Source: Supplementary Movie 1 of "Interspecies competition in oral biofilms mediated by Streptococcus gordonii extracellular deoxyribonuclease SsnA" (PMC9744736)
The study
The authors characterise SsnA, a cell wall-associated extracellular DNase of the oral bacterium Streptococcus gordonii, and test what the purified enzyme does to biofilms of Streptococcus mutans and of mixed oral bacteria.

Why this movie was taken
A dual-inlet BioFlux microfluidic channel was seeded with untreated human saliva, then fed with flowing cell-free saliva as the only nutrient, at 37 °C. One inlet also carried SsnA (5 µg/mL in the legend; 5 µM in the methods). Left panel: phase contrast. Right panel: the same field, Yoyo-1 dye staining extracellular DNA (labelled DNA, green lettering). The dashed line separates the two streams; the frames label the upper half SsnA and the lower half Control, although the paper's text puts SsnA in the lower half. The red arrow is not explained, but probably marks flow direction. Images every 10 min, for 20 h according to the legend; the printed clock, apparently h:min, runs from 00:00 to 17:10. The panels and clock may not stay in step at the end of the file. Scale bar 50 µm.

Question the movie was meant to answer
How do biofilm and extracellular DNA change over time in each half of the channel, and do the halves differ?

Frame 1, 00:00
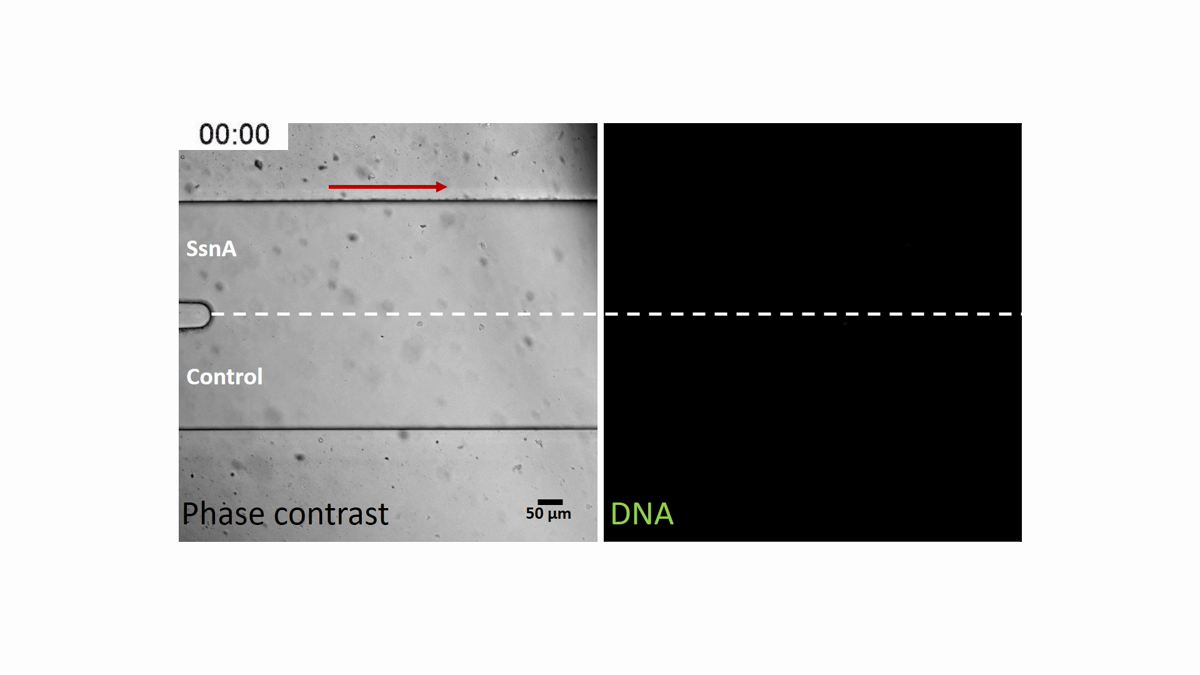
Bacteria from untreated human saliva have been seeded in this channel and will have to build a biofilm on saliva alone. In the mouth, early colonisers, many of them streptococci, bind the film of salivary proteins that coats surfaces, then divide, recruit partners and embed themselves in a matrix of polysaccharide, protein and extracellular DNA. That DNA comes from lysed or DNA-releasing cells, and in other oral biofilms it is thought to support adhesion and structural integrity (PMC8757797). SsnA, a DNase from S. gordonii, should cut it. The two inlet streams meet just past the divider and probably run side by side with little mixing beyond diffusion, so the same inoculum can grow with and without enzyme. I follow the printed labels, SsnA above and Control below, though the paper's text reverses them.

At the start, neither community has formed a visible biofilm: both lanes are almost bare, and similar specks outside the channel walls suggest much of the speckling is not bacterial. Single cocci, about 1 µm across, would barely register at this scale, so attached founders may be present. Yoyo-1 gives only a faint trace at one speck in Control beside the interface, and a fainter one at a speck in SsnA, so a little stainable DNA probably arrived with the inoculum. Elsewhere any matrix DNA is below detection. The halves therefore start much alike.

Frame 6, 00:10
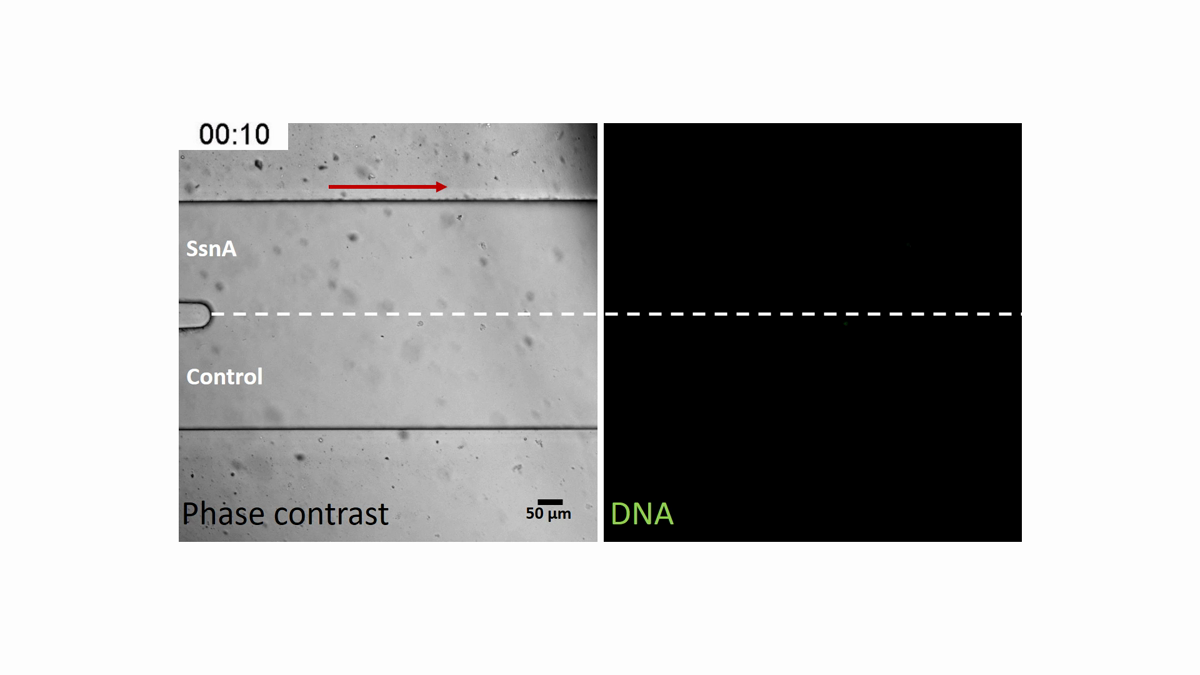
Neither community has visibly grown in these ten minutes, which is unsurprising: the interval is probably shorter than one division for most oral bacteria, and founders may still be attaching and adjusting to a diet of saliva alone. No new clusters appear in either lane. Yoyo-1 still gives only the same two faint traces, the Control one slightly brighter, so SsnA has no detectable matrix DNA to cut and its effect cannot yet be judged.

The one clear change is in the SsnA lane, where a dark particle a few micrometres across now sits roughly 75 µm farther along the arrow, slightly nearer the wall. If it is the same particle, it was loosely held and dragged by the flow, supporting the reading of the arrow as flow direction; one particle leaving and another landing would look the same. It could be a salivary aggregate or debris, so its movement is not evidence that SsnA loosened attachment.

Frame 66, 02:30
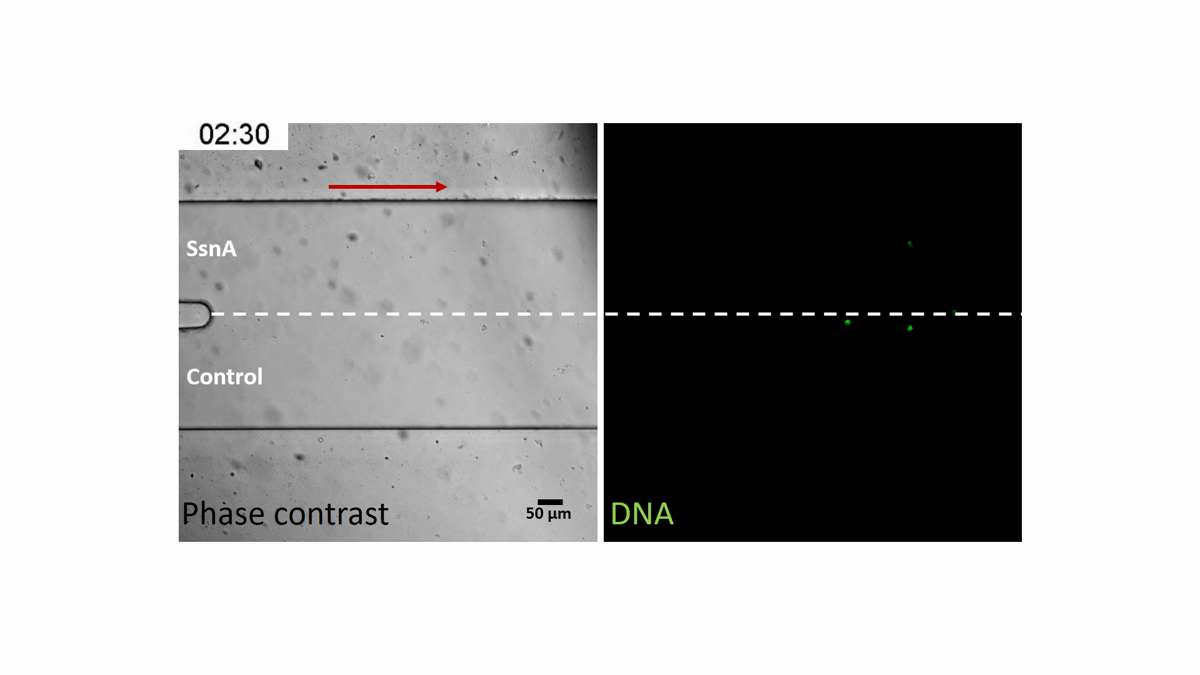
Yoyo-1 now detects DNA at a few fixed points, but neither half has built a substantial biofilm. Two brighter spots in Control, a dimmer one in SsnA and a faint one on the interface strengthen steadily without moving; by about 00:30-00:40 the three main ones are all measurable. The main spots coincide with phase specks already present at 00:10, so DNA is probably becoming stainable in or on material that settled early. Dead or dying bacteria, or a shed host cell, could be slowly admitting dye; DNA released by a small microcolony is also possible, though none of these specks clearly grows.

These few spots cannot show an enzyme effect. Both Control spots lie near the interface, where some SsnA could diffuse across, and DNA inside a permeabilised cell might stain yet remain shielded from SsnA.

In Control, near the downstream edge of the field, a tiny granular cluster with no DNA signal has appeared by about 01:30 and enlarges slowly at a fixed site, probably the first founders dividing. The loose dark particle in SsnA shows up farther along the arrow in successive images to 01:50, then is gone by 02:00, consistent with flow carrying weakly held material in hops.

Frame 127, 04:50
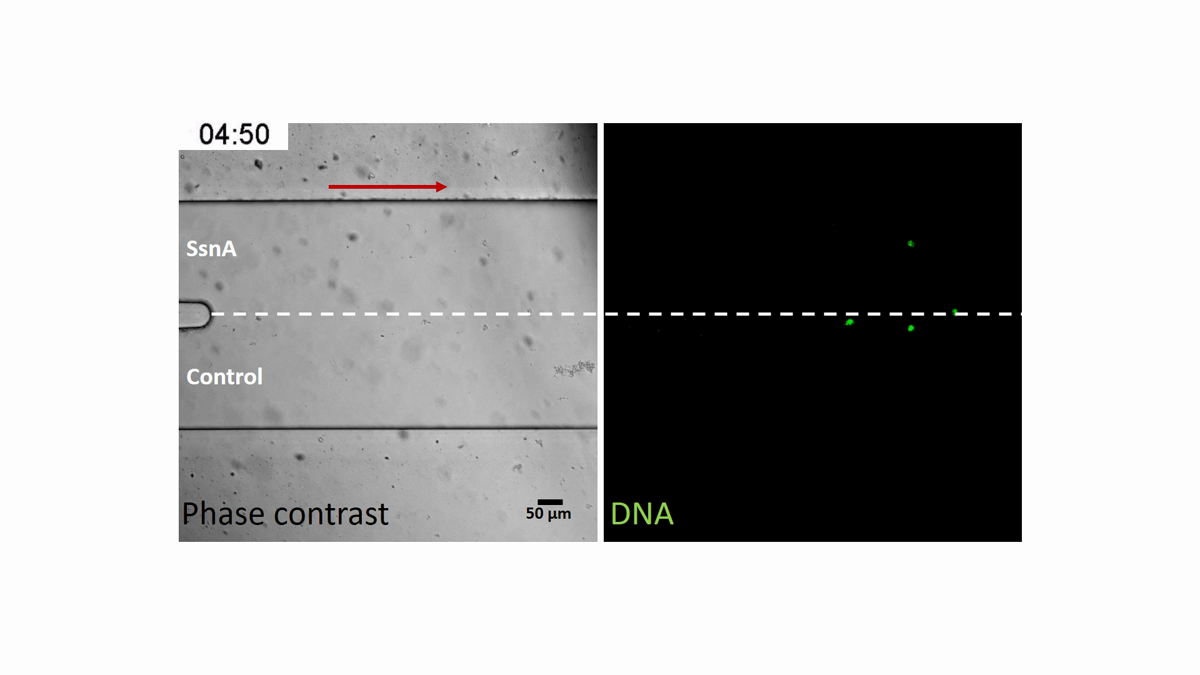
Bacteria in Control are building the first obvious microcolony. At the downstream edge of the field, well away from the interface, the tiny cluster already there darkens, thickens and spreads at its site into a ragged streak roughly 80 µm long by 04:50. Its covered area increases about fivefold from 02:20 to 04:40, doubling roughly once an hour. That steady rise fits attached cells dividing on saliva, though recruitment of passing cells could add to it. Its stream-aligned form suggests chains, perhaps streptococcal, but species cannot be told here. Smaller specks just past the divider in Control also enlarge, about threefold, so growth is not confined to one founder site.

The colony has no detectable Yoyo-1 signal, so its early growth does not require DNA build-up at a level this assay can see; intact cells largely exclude the dye. DNA spots instead strengthen at the earlier sites, and the one at the interface becomes clear. The SsnA spot brightens too, so that DNA is probably shielded, perhaps inside a dead cell, or exposed faster than it is cut.

SsnA has no visible colony, but a few growth sites in Control could simply reflect where founders landed.

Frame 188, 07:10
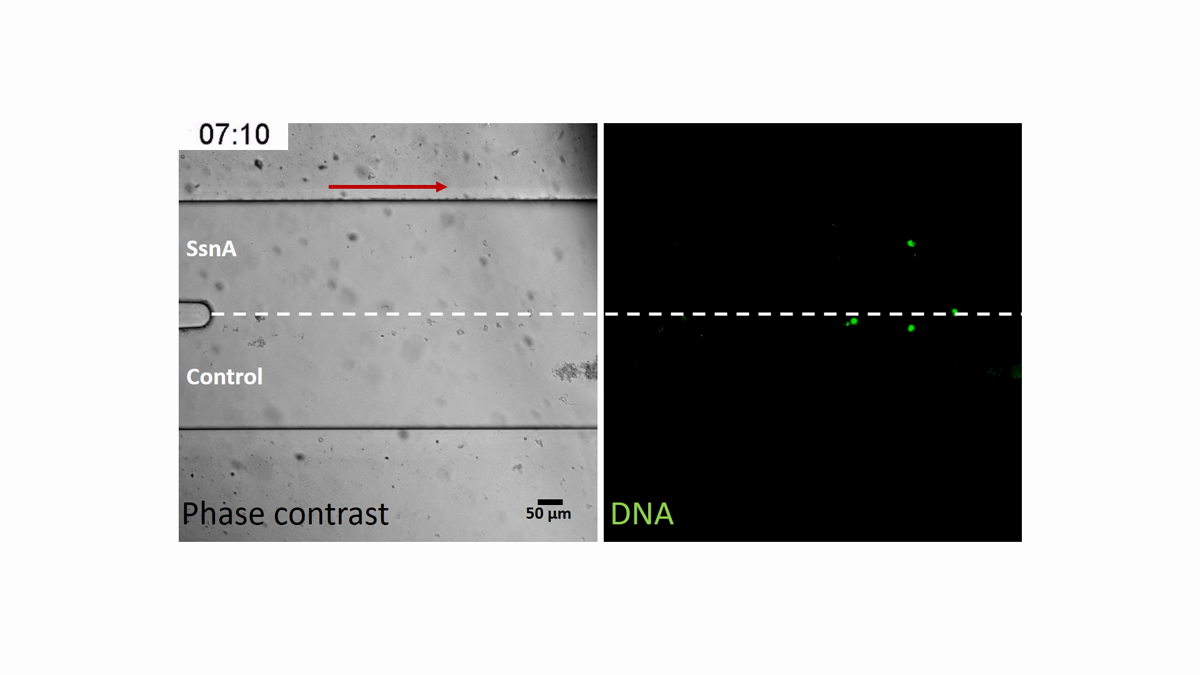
Bacteria in Control are now growing at several sites. The downstream colony thickens into a dense mass, more than doubling its area, and small granular clusters near the interface and past the divider enlarge gradually. A thread-like chain near the outer wall lengthens and loops, as expected if cells divide without separating. SsnA still has no clear colony. Several Control sites make chance landing of one founder a weaker explanation, but uneven seeding between lanes could still produce this. The interface clusters may receive some diffusing SsnA; if so, that dose does not stop them.

Yoyo-1 signal appears in the downstream colony within ten minutes, at about 05:00, in a few patches, then weakens by 06:40 and starts to recover. Stainable DNA therefore comes well after the colony is established. A few cells have probably lysed or become leaky; the later fall could be DNA washing away or material leaving the field.

At 07:00 a loose aggregate about 80-100 µm across, carrying weak DNA signal, lies across the interface, mostly in Control, and is gone ten minutes later. It touches one Control DNA spot, which shifts about 6 µm downstream in that same image and leaves a dim remnant, so the passing aggregate probably dragged it. The SsnA spot keeps brightening, again suggesting shielded DNA.

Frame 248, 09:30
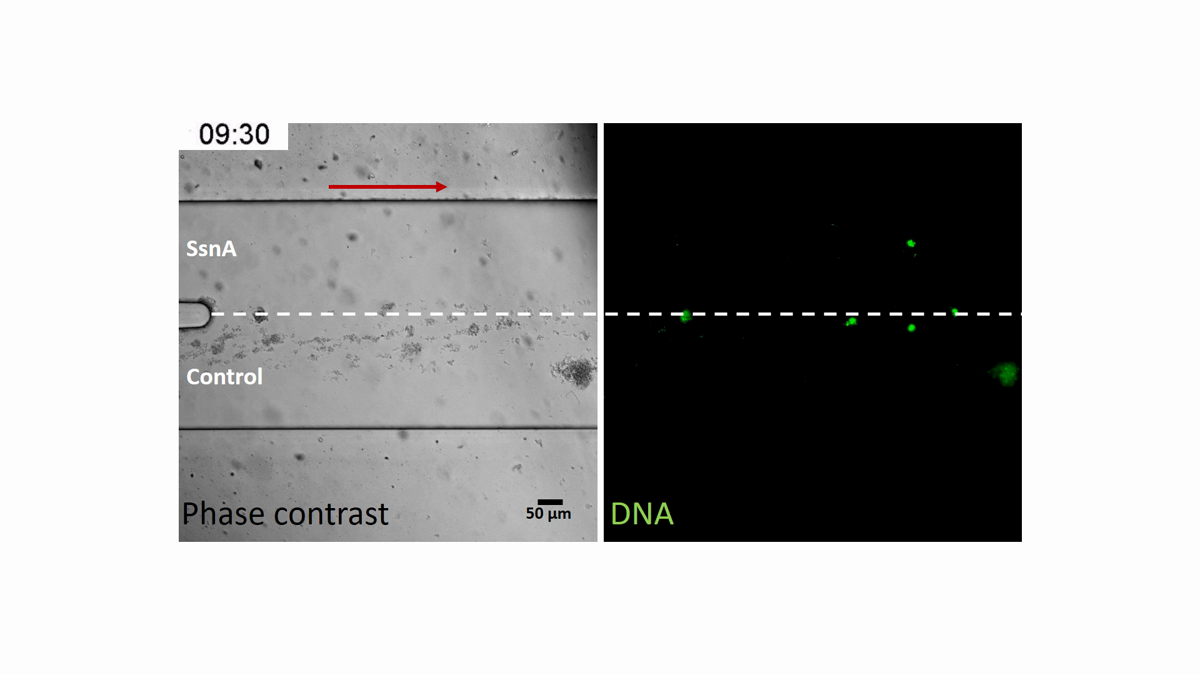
Biofilm in Control now spreads partly by moving aggregates as well as local growth. A dense clump roughly 75 µm long enters from upstream by 07:30 and travels in stops and starts: about 70 µm, then some 230 µm by 07:50, almost nothing around 08:00-08:10, then about 120 µm more, reaching across the interface at 08:20 before it is gone by 08:30. It probably rolls or drags along the surface, gripping and releasing. Small clusters appear along its path, including a ragged patch where it paused, so it likely shed cells; these persist and thicken, forming a stream-aligned band by 09:30. One passing clump can thus seed many Control sites. The clump carries weak Yoyo-1 signal, so some of its DNA is stainable.

The downstream colony, which had divided into two masses, loses the outer one past the field's edge by 08:20. The remaining mass becomes rounder and denser, and its DNA signal then rises steeply, suggesting accumulating matrix DNA or leaky cells. DNA also strengthens at an interface clump near the divider.

SsnA stays nearly bare away from the interface, but small clusters now grow along its side of that boundary, and dark biomass starts to coat its shoulder of the divider.

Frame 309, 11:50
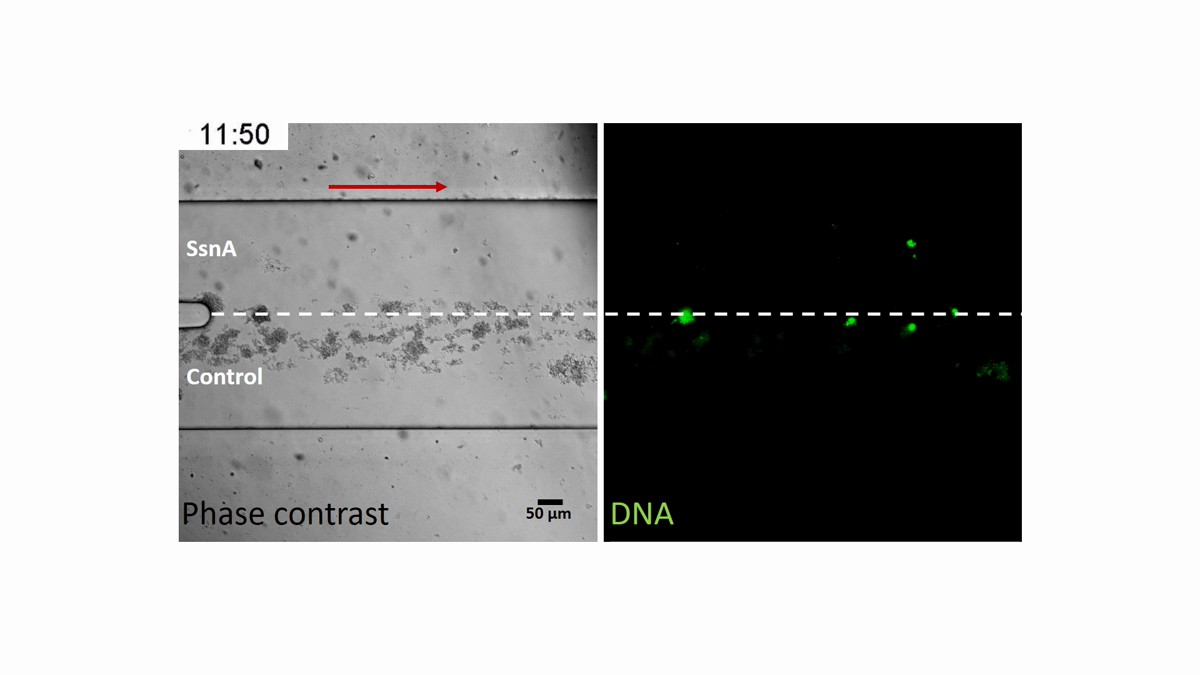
The bacteria in Control are merging separate clusters into a thicker biofilm. Most clusters near the interface enlarge in place and join along the flow, as expected if attached cells divide and recruit partners. Weak Yoyo-1 signal now appears in the upstream part of this band, so some cells there are probably leaky or releasing DNA, again after biomass has built up.

The downstream colony partly detaches: from about 09:50 its dense, DNA-rich portion slides past the field's edge, leaving a looser mass that persists and spreads with dimmer, patchy DNA. That DNA loss mostly reflects material leaving, so DNA accumulation did not secure the whole colony.

SsnA gains a granular patch well away from the interface: a speck lands at 10:50, and the patch is established by 11:00. So abrupt a start suggests an aggregate landed, but its area then rises by more than half by 11:40, so the cells probably divide there. Biofilm also thickens along the SsnA side of the interface and on its shoulder of the divider. At equal phase darkness this growth shows essentially no Yoyo-1 signal, while upstream Control clusters begin to stain. DNA digestion would do that, but so would younger cells. Control's outer lane is still bare too, so seeding or local flow also shapes this pattern.

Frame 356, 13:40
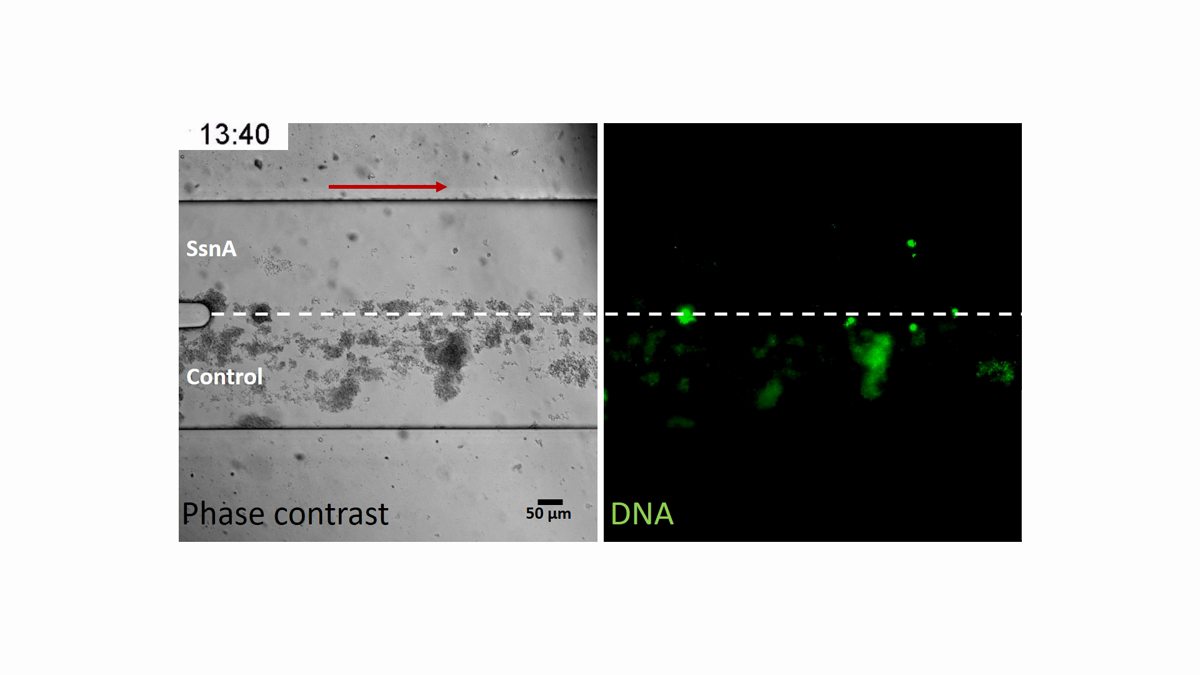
Control's biofilm now expands mainly through large, cohesive aggregates arriving from upstream. One appears in the formerly bare outer lane at 12:00, compacts, travels about 110 µm between 12:20 and 12:40, then slows to a creep, probably by re-anchoring. More arrive by 13:20: one touches this slowed clump and another settles against the outer wall. A dense mass that appears downstream of the divider at 13:20 is about 220 µm farther on at 13:30, trailing a strand, and by 13:40 forms a clump roughly 150 µm long about 300 µm from where it appeared, perhaps enlarged by cells collected on the way. Small clusters dot the outer lane, as if shed.

These aggregates carry Yoyo-1-stained DNA on arrival, strongest in the largest, thickest clump. The DNA therefore accumulated largely upstream; it may help bind cells together, but dead cells could also supply the signal.

SsnA receives no such clump, yet its bacteria keep growing: the patch roughly doubles in area and gains a few faint DNA specks, and dense biofilm fills most of its margin along the interface. At matched phase darkness that margin and the mass on SsnA's divider shoulder remain almost unstained, while Control's clusters stain clearly. This suggests less accessible DNA on the SsnA side rather than absence of growth. The imported Control clumps may be older, so the contrast is not proof of digestion.

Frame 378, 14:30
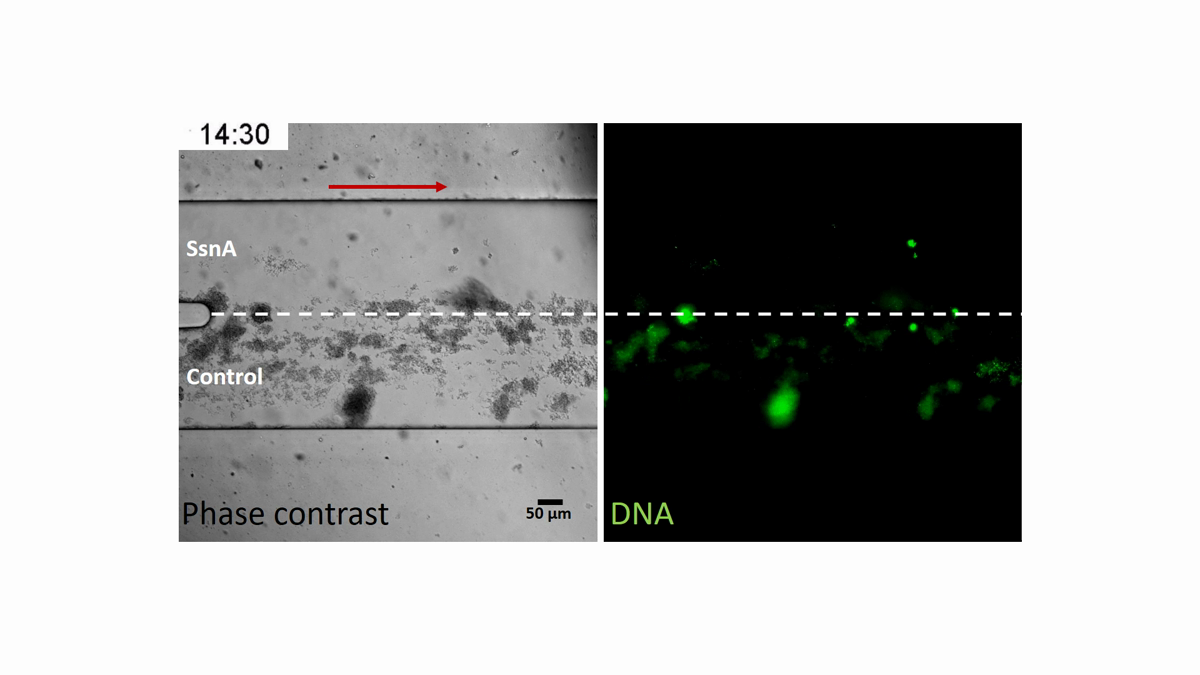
Control's biofilm is being reshaped by the capture and break-up of whole aggregates, much faster than division could manage. A new DNA-bearing clump appears near the outer wall by 13:50, moves downstream at very roughly 5-10 µm/min and meets the slowed clump by 14:10. Together they compact into a dense mass with stronger Yoyo-1 signal, which then only creeps. The brightening probably reflects material piling up more than new DNA release. Cells also thicken near the divider, with more DNA there.

The large clump of 13:40 leaves its place, and a thinner open ring about 100 µm farther downstream, probably its remnant, opens into an arch and splits by 14:20. Stainable DNA therefore did not keep that material in one piece.

At 14:30 an aggregate abruptly appears on the SsnA side of the interface. Its dim DNA could reflect digestion, but it is out of focus and its source is unknown. Deeper in SsnA the patch keeps growing, by about a fifth, and its DNA specks strengthen about fivefold, so enzyme exposure, if the label is right, does not keep this patch free of stainable DNA. The biofilm already lining SsnA's margin and divider shoulder remains far dimmer than equally dark Control biofilm.

